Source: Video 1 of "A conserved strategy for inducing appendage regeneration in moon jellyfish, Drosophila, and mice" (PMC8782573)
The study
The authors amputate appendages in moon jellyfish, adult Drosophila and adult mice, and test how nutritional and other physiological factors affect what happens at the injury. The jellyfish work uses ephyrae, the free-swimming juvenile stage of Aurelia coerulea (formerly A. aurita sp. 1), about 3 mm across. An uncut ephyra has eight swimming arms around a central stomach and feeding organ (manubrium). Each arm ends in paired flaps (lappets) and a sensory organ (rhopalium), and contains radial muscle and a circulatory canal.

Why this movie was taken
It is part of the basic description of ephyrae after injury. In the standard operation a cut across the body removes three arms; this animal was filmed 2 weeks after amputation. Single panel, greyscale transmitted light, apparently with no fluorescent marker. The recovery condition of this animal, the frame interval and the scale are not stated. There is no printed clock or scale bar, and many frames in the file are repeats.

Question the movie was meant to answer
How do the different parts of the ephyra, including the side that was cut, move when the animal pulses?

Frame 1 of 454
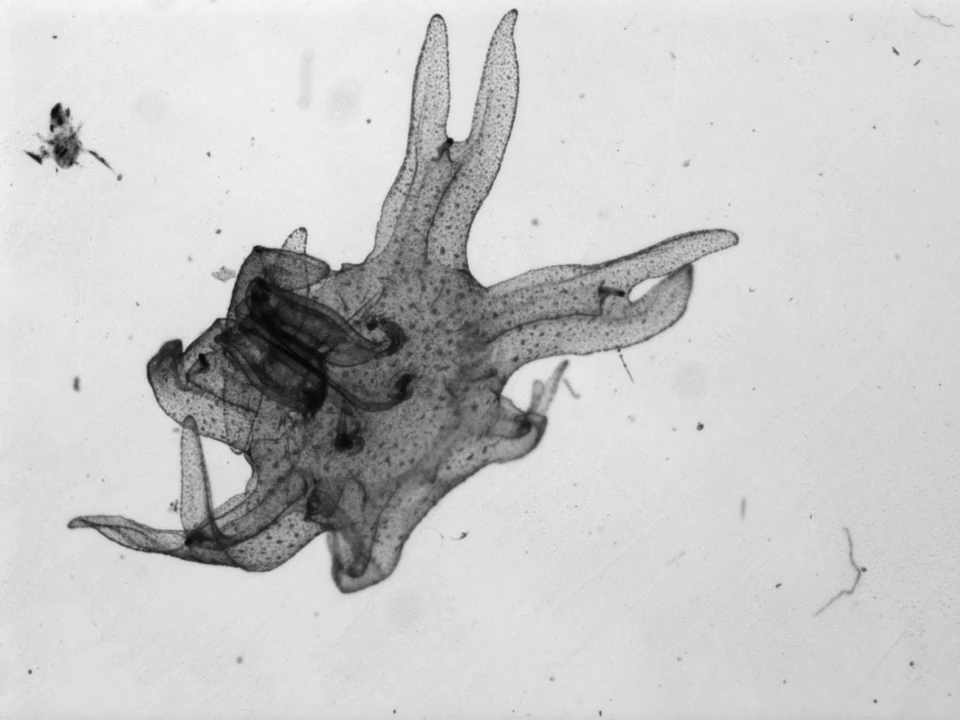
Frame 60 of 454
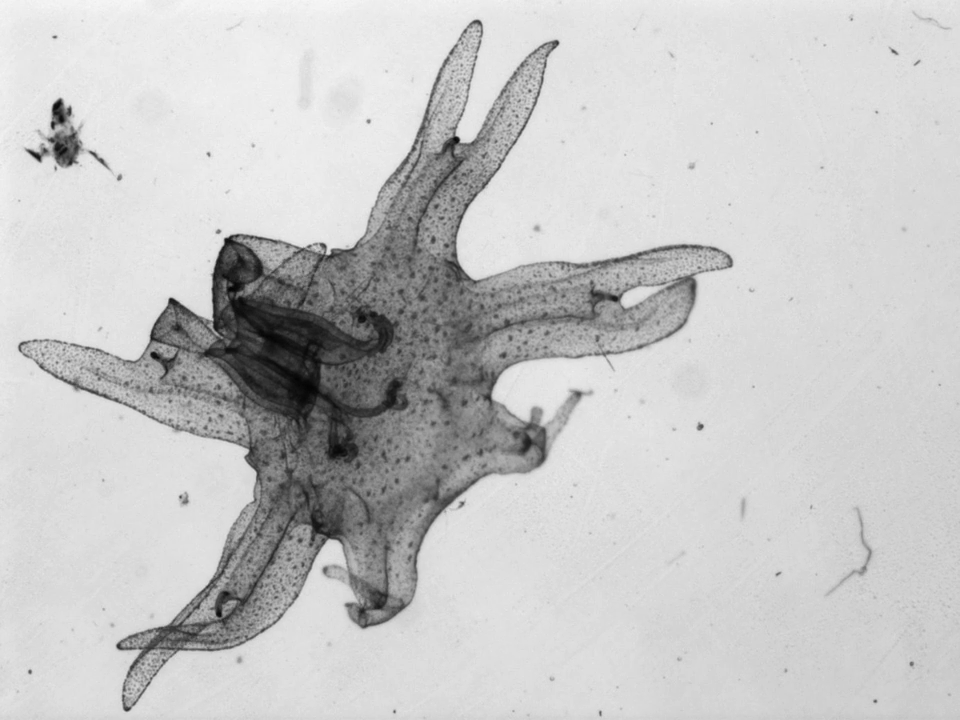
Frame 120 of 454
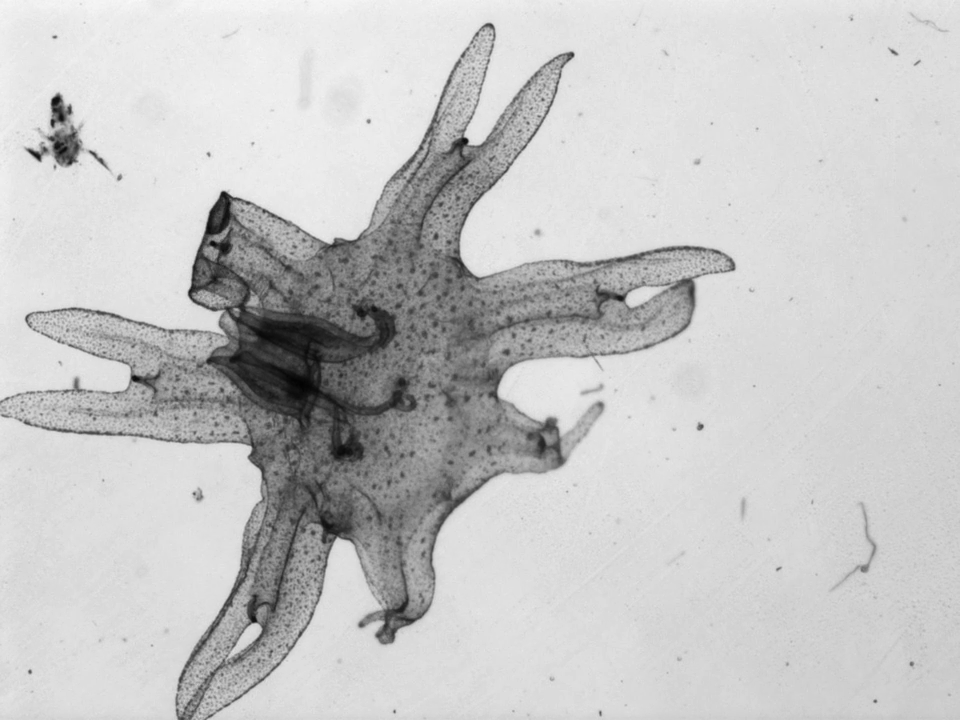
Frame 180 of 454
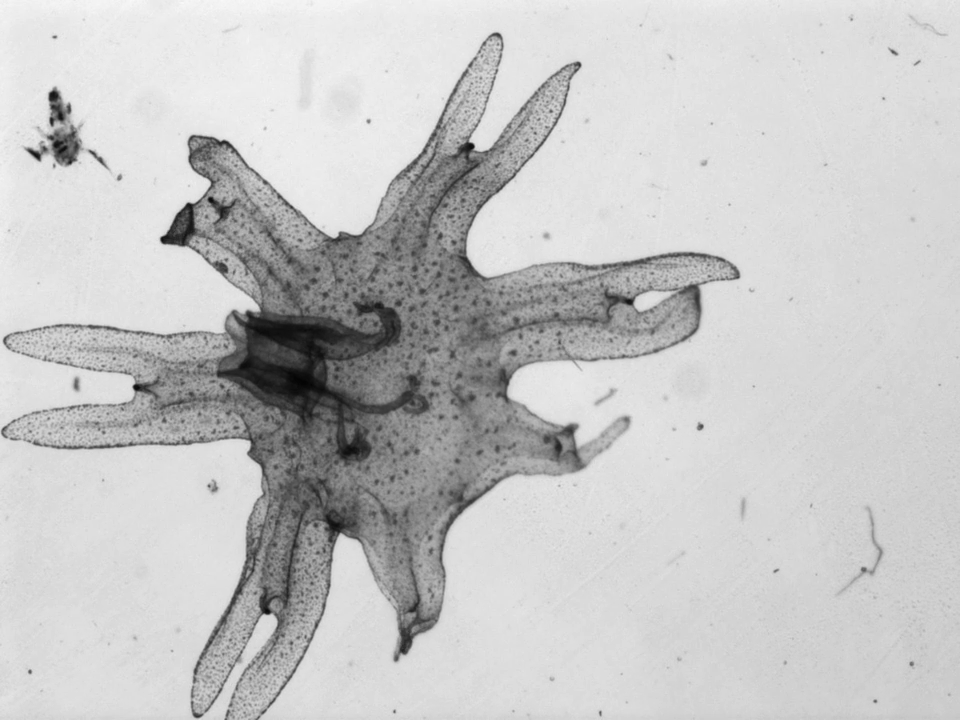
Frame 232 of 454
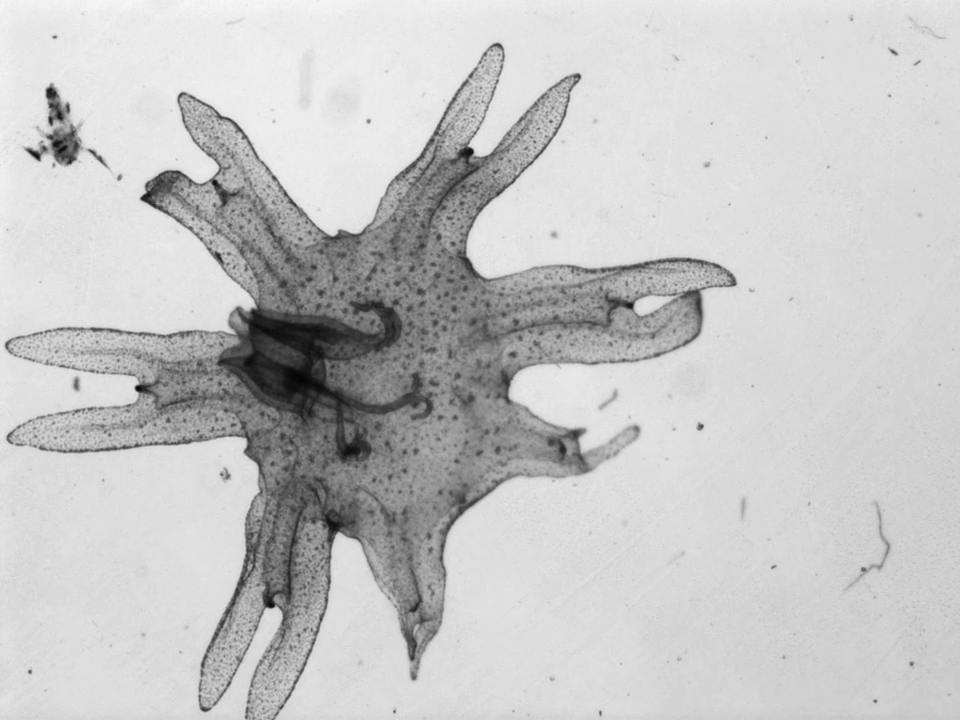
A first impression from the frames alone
Two undersized arms on the amputated side already carry arm-like pattern: paired tip processes and, on at least one, a dark rhopalium-like spot. Seen: two short projections stand on the margin where arms would have been removed. Both stay shorter and narrower than the five long arms even when fully unfolded (232, 343). Each shows paired tip processes, and one has a dark spot between them (403, 450; dark marks also at 60-232). Known: cut Aurelia ephyrae are described as re-spacing their remaining arms, so an outgrowth with lappets and a sensory organ would be a different response, true appendage regrowth. Inference: these are regenerating arms in which the pattern forms before full size. A remnant left by an incomplete cut is the main alternative.

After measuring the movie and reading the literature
Cut young jellyfish regrowing two small arms
Two weeks after amputation, this one young jellyfish carries two short, tapering arms with unequal paired tip flaps and a canal ending in a dark spot; these are regrowing arms, as the source paper already says of this very movie.

What cannot be shown comes first. No picture of this animal just after the cut exists, nor a stain of it, so an empty starting margin, the cell types and the order of growth are untested. The claim kept covers one animal and its two short arms.

An Aurelia ephyra that loses three arms usually re-spaces those left. Here, two weeks after the cut, two small arms stand in the gap between five long ones. Without lappets they are 0.52-0.59 and 0.81-0.82 of the mean long arm. Both taper: near the end they are 53-59 px wide against 96-118 px, but their bases are 84-97 px against 95-110 px. Both end in two unequal processes, with the longer facing the gap. A canal reaches the end of each and stops at a dark spot. The first reader was sure of one spot; there are two. They are fainter than the four rhopalia measured in long arms (optical density 0.67-0.74 against 0.90-1.20; trunk control 0.51-0.56) and lie 20-27 px from the notch, not 6-9 px. An immature rhopalium is likely but not shown; the source itself says that not all regenerates develop rhopalia.

Regeneration is the best explanation. A merely trimmed arm would not narrow to half width and carry small paired lappets. The near-normal base width goes against a wholly new arm as the only reading: a basal stump may have regrown its outer part.

Both short arms fold in 5 of 5 contractions. However, in 3 of 5 onset frames the cut side is already folded while opposite long arms are extended, and in frame 450 a long arm bends first. Joint pulsing is real but not strictly simultaneous here; most frames are repeats, so timing cannot be resolved.

None of the main finding is new. The caption of this video names these structures as arm regenerates pulsing with existing arms. The text reports canal, muscle, neurons and rhopalia, unequal sizes within one animal, and two-arm regrowth in 32% of cases. Figures 2 and 3 and their supplements show comparable arms, stains and counts.

What remains is small: the gap is about 132 degrees and the short arms sit at 36/60/36 degrees, not evenly, a result that survives shifting the centre. This assumes eight original arms. Daily imaging of identified animals from the cut, scoring angles, lappets and rhopalium position, would test it.

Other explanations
(a) Merely trimmed arm, no regrowth, about 3%. FOR: razor cut by hand, near-normal base width in E, short arms beside the flanking long arms. AGAINST: taper to about half width and small paired lappets, which a cut arm would lack. A basal stump that then regrew (perhaps 30-40%, inference) is a version of regeneration and cannot be tested here. (b) Naturally stunted arms, 1-2%. FOR: about 10% of ephyrae are not eight-armed (PMC8156412). AGAINST: both lie together on the cut side and the authors call them regenerates. (c) Non-specific buds, below 1%: those lack structure (Fig 3b), while these have canal and lappets and exceed the 0.15 threshold. (d) Artefact or foreshortening, below 1%: two relaxed frames agree and features persist through pulses. (e) Spot is pigment or canal contents, not a rhopalium, about 40%: fainter than all 4 rhopalia measured and set back; the source itself says that not all arm regenerates develop rhopalia (Fig 2-supp 1).

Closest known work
Nearest: PMC8782573, the source (opened by passages and figures): same animal, same claim, with stains and population counts in others. Left as new: only this animal's measurements (taper, spot set-back, angles, unequal lappets). PMC12344487 (opened by passages): halved Cassiopea ephyrae regenerate and re-symmetrize with fewer rhopalia; different species and cut. PMC8156412 (opened by passages): review stating that Aurelia ephyrae restore symmetry without replacing arms, which the source revises. PMC7524552 (abstract opening only): Clytia fragments regain shape and manubrium. Abrams et al. 2015 was not returned by my searches; known here only through citations.

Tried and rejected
Video 2 as control: no animal resolved. One enlargement panel missed its target and was ignored (upper right). Width as proof against a stump: rejected for the base after measuring taper; kept only against simple trimming. Strictly simultaneous pulsing: not kept, since the cut side is folded first in 3 of 5 onsets; tilt and sparse distinct frames prevent timing. Oblique cut as cause of unequal lappets: a straight cut should leave the gap-facing side shorter, but it is longer in 2 of 2; no further test. Published panels were compared by eye only, so recurrence of the spacing or lappet asymmetry is not claimed.

